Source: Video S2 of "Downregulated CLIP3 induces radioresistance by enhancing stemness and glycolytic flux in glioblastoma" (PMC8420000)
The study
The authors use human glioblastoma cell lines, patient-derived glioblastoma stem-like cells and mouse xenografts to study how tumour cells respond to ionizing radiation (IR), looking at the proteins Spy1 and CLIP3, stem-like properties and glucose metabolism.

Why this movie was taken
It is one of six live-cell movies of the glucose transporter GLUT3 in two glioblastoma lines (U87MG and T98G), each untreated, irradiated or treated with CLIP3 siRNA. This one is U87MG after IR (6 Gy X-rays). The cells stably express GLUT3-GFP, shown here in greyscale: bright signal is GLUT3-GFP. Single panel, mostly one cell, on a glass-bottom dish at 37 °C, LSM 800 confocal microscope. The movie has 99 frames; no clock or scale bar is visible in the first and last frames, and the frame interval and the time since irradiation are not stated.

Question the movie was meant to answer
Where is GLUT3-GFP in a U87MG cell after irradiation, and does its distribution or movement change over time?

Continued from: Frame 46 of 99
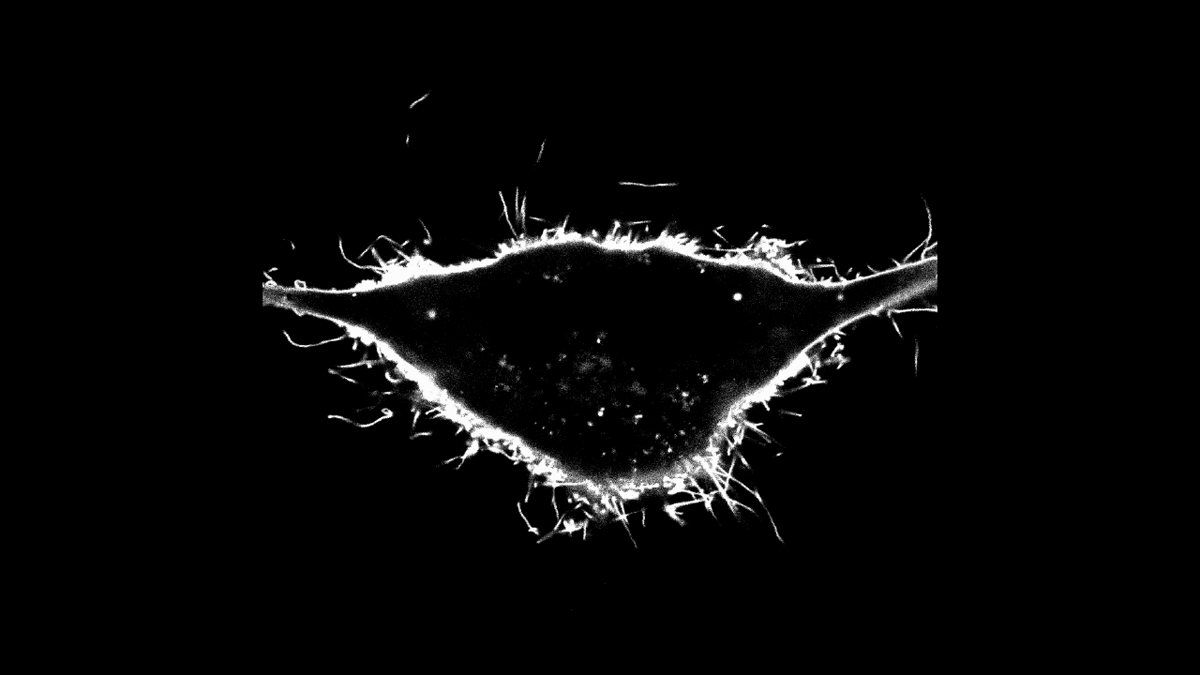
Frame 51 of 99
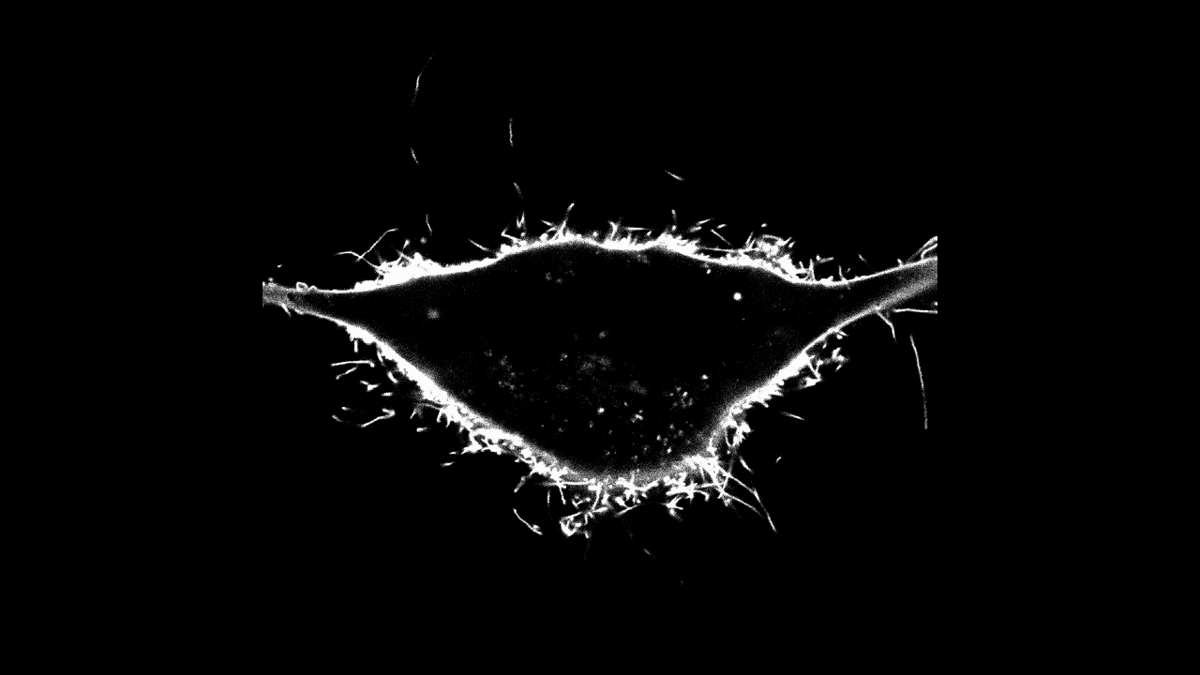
The irradiated cell keeps GLUT3-GFP mainly at the plasma membrane while its long protrusions pass in and out of the section. The clearest case lies below the broad margin: a distal piece appears alone, the next frame shows a thread running back toward the fringe, and one frame later only traces remain. An existing filopodium-like extension tilting through the plane explains that order better than growth and collapse. Above the upper margin, another extension likewise joins up from pieces, holds a kinked shape for two frames, then breaks up. The thread under the right process also becomes long, but its outer part shows before the inner stretch and its tip reaches about as far as it did some ten frames ago, so re-entry into the plane is likelier than tip growth.

Inside, the brightest punctum stays fixed and the left-shoulder one blurs again. In the middle of the pool, a bright punctum moves by about its own diameter away from a faint central patch, comes to overlap a dim vesicle, and then dims there. The two may be docking, or may only be superimposed as the punctum leaves focus. The lower-right cluster again looks like a loose ring, as it did around frame 30, perhaps vesicles around an unlabelled organelle; no net exchange with the surface is evident.

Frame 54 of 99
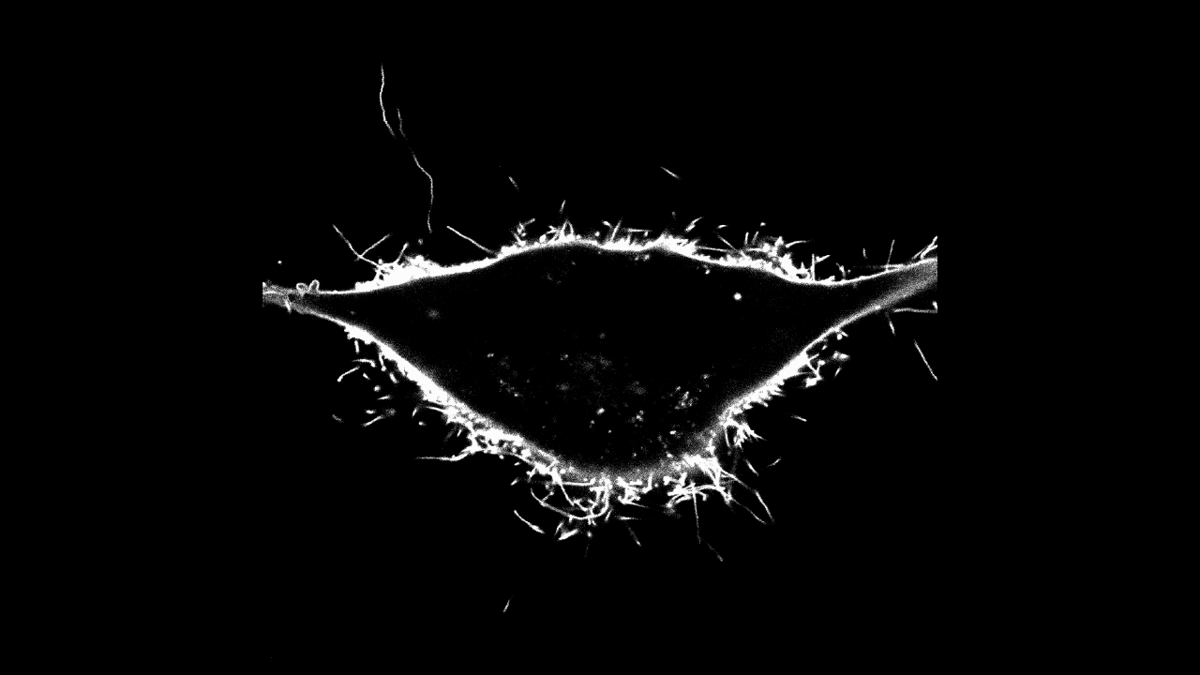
The irradiated cell keeps GLUT3-GFP mainly at the plasma membrane while its filopodium-like extensions swing and coil. Far above the left shoulder, scattered pieces lengthen over three frames into two long strands that briefly run side by side. Not every aligned fragment therefore need belong to one thread, as I had tended to assume; these may be neighbouring extensions or one folded back. Beneath the right process, the long thread pivots outward until it meets the edge of the view, so its shorter visible length is not evidence of retraction.

On the left process, a second hollow arch rises from the membrane beside the flattened ring. The arch is broad-based and its interior looks continuous with the process, which fits a small bleb or membrane fold better than a curled filopodium. Below the broad margin, threads bend into a wide arc.

Inside, the brightest punctum stays put. Several puncta near the lower right margin dim and partly return, while the diffuse membrane signal there widens slightly, fitting a small shape or focus change better than GLUT3 uptake.

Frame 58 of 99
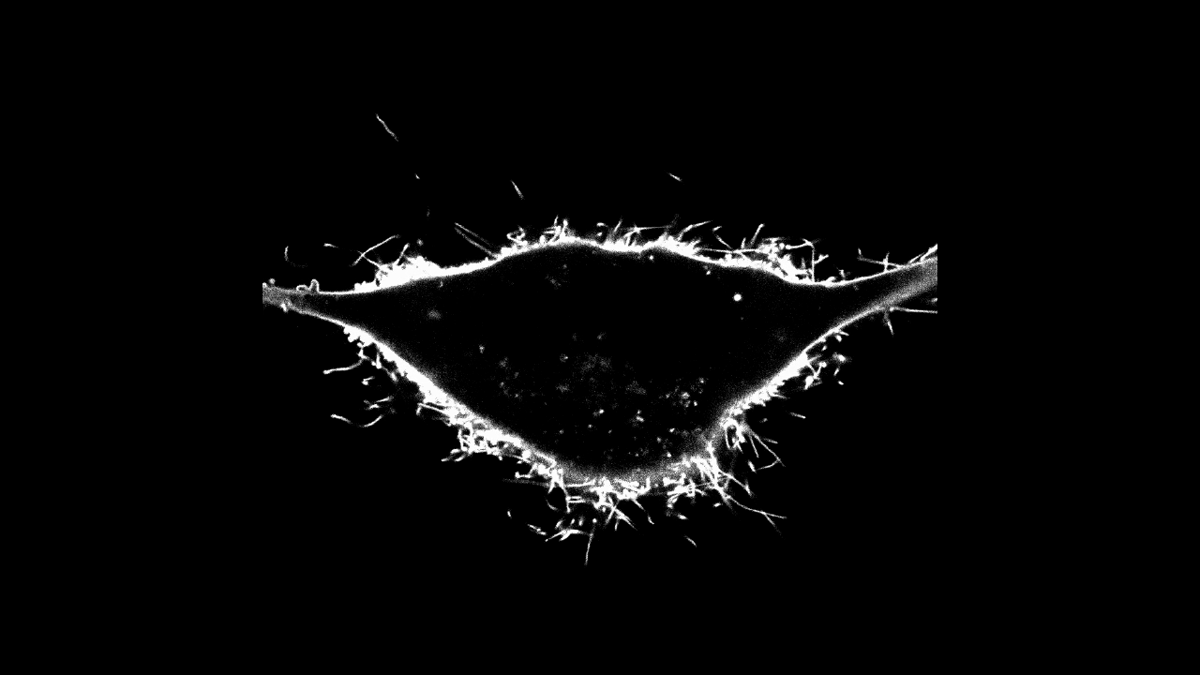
The irradiated cell keeps GLUT3-GFP mainly at the plasma membrane while its filopodium-like extensions uncoil and swing, and one internal vesicle makes a small directional move. On the left process, the flattened ring shrinks toward the membrane while the hollow arch beside it stays tall, so the two bulges rise and fall separately. Below the broad margin, the wide arc lasts one more frame, then breaks up; a smaller loop closes near its left end and partly opens again, through bending, tilting out of the section or both. Off the lower left flank, a thread pivots downward, briefly looks long, then is lost. Far above the left shoulder, the strands fragment and partly reappear, fitting repeated passage through the plane.

Inside, a punctum on the left of the endosome-like pool shifts stepwise toward the left process by about its own diameter, away from the broad margin, while most neighbours stay put. Whole-cell drift is therefore unlikely; slow microtubule-based transport or local cytoplasmic movement is possible. It neither leaves nor reaches the membrane, so no surface exchange is shown.

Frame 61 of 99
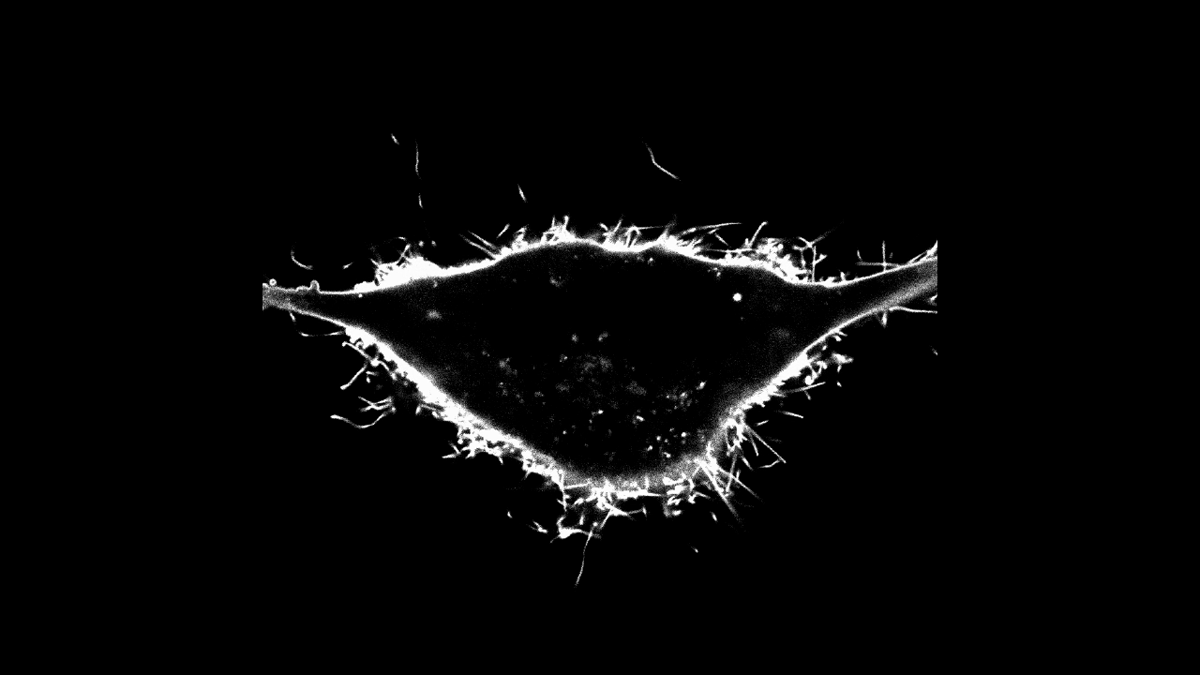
The irradiated cell keeps GLUT3-GFP mainly at the plasma membrane while its filopodium-like extensions pivot, and the one vesicle I had picked out as moving steps back. On the lower left flank, a thread turns from nearly level to steeply downward around a roughly steady base, so it swings rather than regrows. Beneath the broad margin, another reaches farther outward at each step, which fits actin-driven tip growth or gradual entry into the plane. Above the upper margin, a short piece abruptly gains a kinked distal part, more like tilting into view. On the left process, the old ring has sunk to a low ridge while the hollow arch beside it remains.

Inside, the left-hand punctum retreats slightly, resolves into a faint pair and dims, so its short run was not sustained. In the last frame the central pair, the crescent-shaped vesicle and the faint signal throughout the cell interior brighten together, while the lower-right ring-like cluster fades. Such a sudden, cell-wide and partly opposed change fits a small vertical shift, not GLUT3 uptake or delivery.

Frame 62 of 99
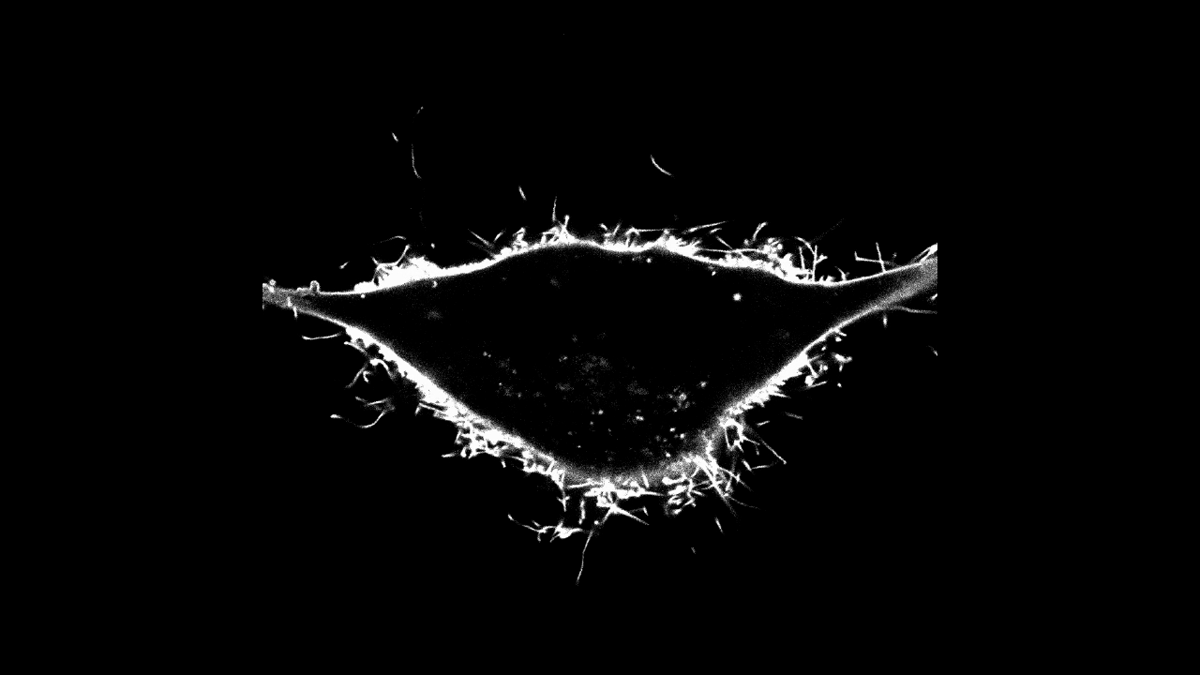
The irradiated cell keeps GLUT3-GFP mainly at the plasma membrane, while its endosome-like pool drops back in one step from the brief brightening of the frame before. The central pair and the crescent-shaped vesicle dim in place, and the bright punctum near the right shoulder looks slightly smaller. The number of visible puncta returns to what it was two frames ago, and none is seen moving to the membrane. The brightening and its loss together therefore fit a one-frame vertical shift of the cell or focus, not a burst of GLUT3 delivery; the saturated rim could not reveal a small gain anyway. The faint pair at the pool's left is clear again, and is probably the punctum that had stepped toward the left process.

Outside, filopodium-like extensions keep moving independently. Beneath the left process, a curved thread straightens around a steady inner end. Below the broad margin, scattered pieces join into a thread while its long neighbour barely changes, so that neighbour's outward extension has paused. Above the upper margin, the kinked distal thread loses both ends but keeps its middle, as expected for partial exit from the section rather than retraction toward the cell.

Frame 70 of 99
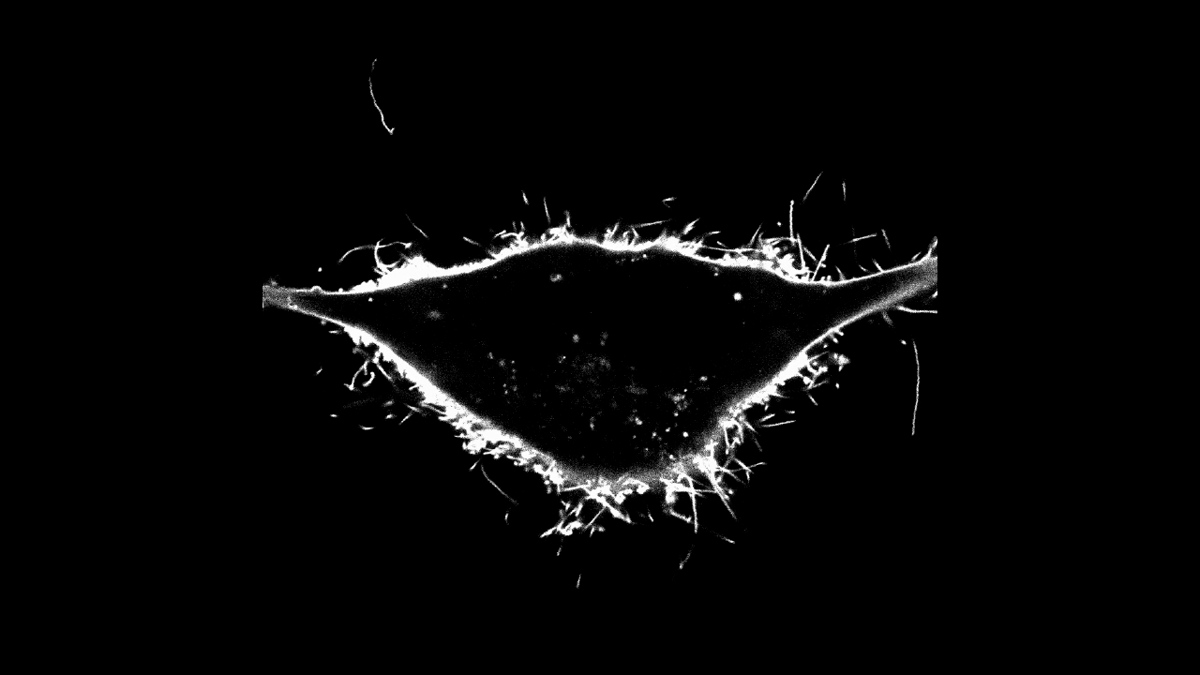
The irradiated cell keeps GLUT3-GFP mainly at the plasma membrane, and its central vesicles brighten and dim repeatedly where they sit. By the end, the central pair and crescent-shaped vesicle are clear again, with several puncta to their left, while the bright right-shoulder punctum never moves. The crescent had already brightened and dimmed once on the way. Such repeated flicker in place, like the single bright frame just before this interval, strengthens the case for small vertical shifts and against GLUT3 delivery to the surface.

Outside, the filopodium-like extensions keep moving. Beyond the left shoulder, pieces briefly line up into a thread pointing to the cell; later its inner part drops from view and only a hooked distal part remains, farther out. Straightening, tip growth or drift could explain that. Under the right process, a long thread enters abruptly, shortens, lengthens and swings upright, perhaps the one that pivoted out of view earlier. Below the broad margin, the paused thread leaves only pieces along its old path, fitting partial exit from the section, while a straight neighbour appears and persists.

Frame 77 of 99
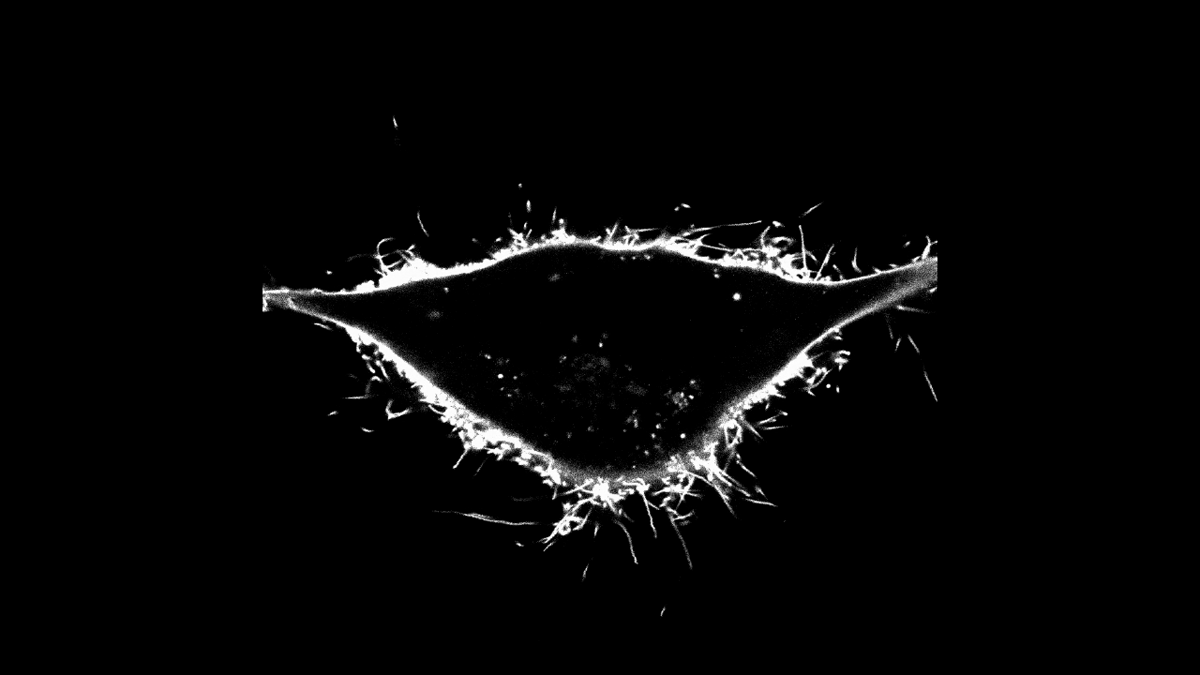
The irradiated cell keeps GLUT3-GFP mainly at the plasma membrane while its filopodium-like extensions sweep around a steady body. Beyond the left shoulder, the distant pieces join for one frame into a kinked thread running almost to the membrane, then separate along the same path. That favours a continuous extension over a drifting fragment, a possibility I had left open. Off the lower left flank, separate segments briefly form a sharply bent bridge between the flank and the fringe below the broad margin; the flank link is then lost, so this is either one looped extension or two crossing ones. Beneath that margin, a long sideways thread gives way to one pointing outward, fitting a pivot at its base.

Inside, the bright right-shoulder punctum stays put, but two vesicles act. Beside the right member of the central pair, a compact bright punctum separates, moves about one diameter toward the faint central patch, and edges back. It may be the punctum that earlier came to overlap this dim vesicle, now undocking, or one passing over it. Farther left, a large bright punctum appears within a single frame and shifts between one and two diameters. Its abrupt entry fits a vesicle arriving from another depth; neither is seen at the surface.

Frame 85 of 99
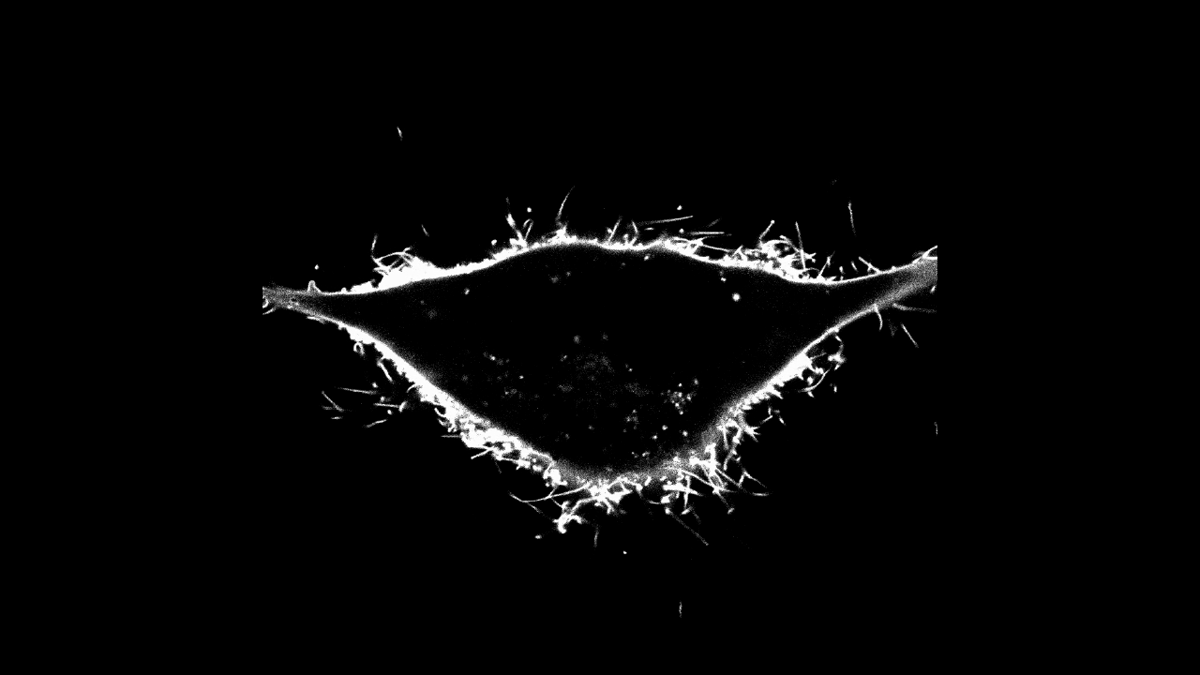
The irradiated cell keeps GLUT3-GFP mainly at the plasma membrane while its filopodium-like extensions keep tilting through the optical section and one internal vesicle travels. The large bright punctum at the left of the pool moves about five of its own diameters toward the left process, mostly over five or six frames, and dims as it goes. Its neighbours barely move, so this is probably transport along a microtubule rather than drift. Meanwhile the compact punctum near the central patch moves back and merges from view with the dim vesicle it had left. The bright right-shoulder punctum stays fixed. Neither moving vesicle reaches the membrane, so no GLUT3 exchange with the surface is shown.

Far above the left shoulder, separate pieces join into one sinuous thread, then all but a short piece vanishes in one step and that piece stays put, fitting partial exit from the section rather than retraction toward the cell. Below the broad margin, a long straight thread is lost near its base while its outer part remains. A fork-like pair then appears briefly there, probably crossing filopodia. Closer to the margin, a sideways thread persists over several frames.

On the left process, a hollow knob rises where the earlier arch had sunk. Its return at the same place suggests a stretch of membrane prone to small blebs or folds.

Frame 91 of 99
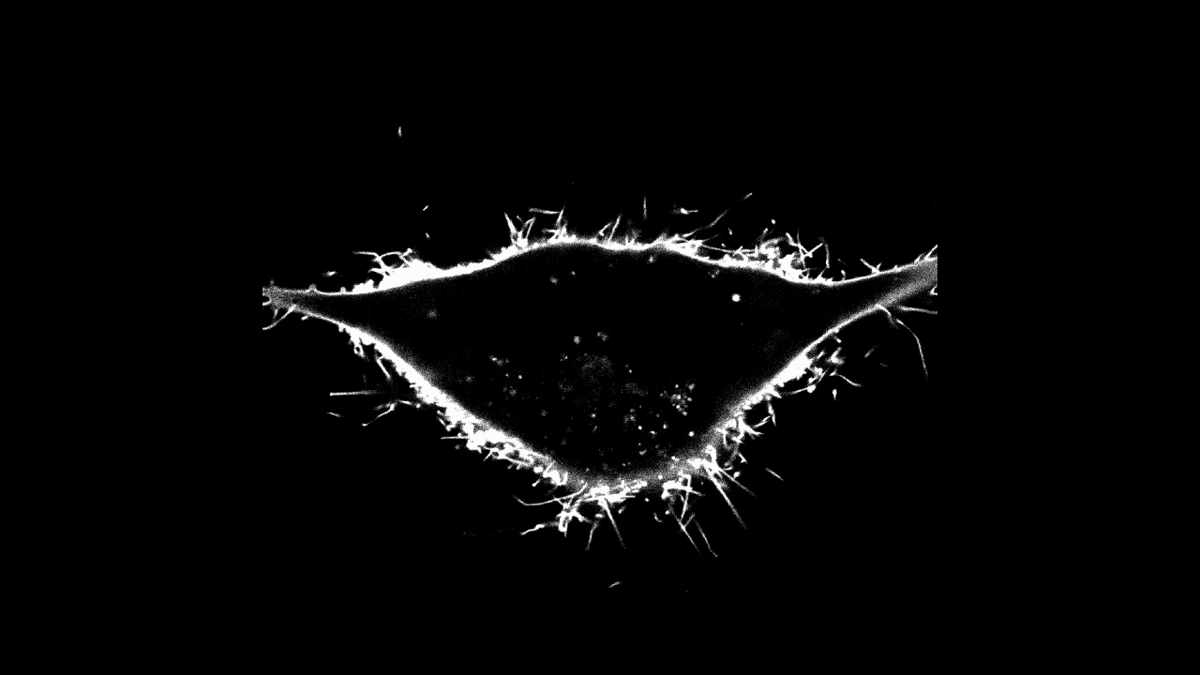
The irradiated cell keeps GLUT3-GFP mainly at the plasma membrane while its filopodium-like extensions swing and straighten. On the upper margin, an outer piece lengthens into a nearly complete thread, shrinks to a fragment, then is followed by a bent thread rooted near the fringe. Under the right process, an outer segment likewise appears before the long curved link to the cell. Seeing tips before bases again favours tilting into the section over growth. Below the broad margin, a hooked thread gives way to straighter, outward-pointing ones, by uncurling or replacement.

The hollow knob on the left process subsides by the end, completing another rise and fall at that site, as a small bleb or membrane fold retracting would.

Inside, the left member of the central pair brightens steadily, puncta beside the right shoulder blur, and the brightest punctum stays fixed. The vesicle that had travelled toward the left process now pauses, flashing bright for one frame and then dim, as if bobbing through the section. One lower-right punctum, nearly stationary until now, makes a small step toward the margin, then stops short of it. Local jostling is likely; GLUT3 delivery is not shown.

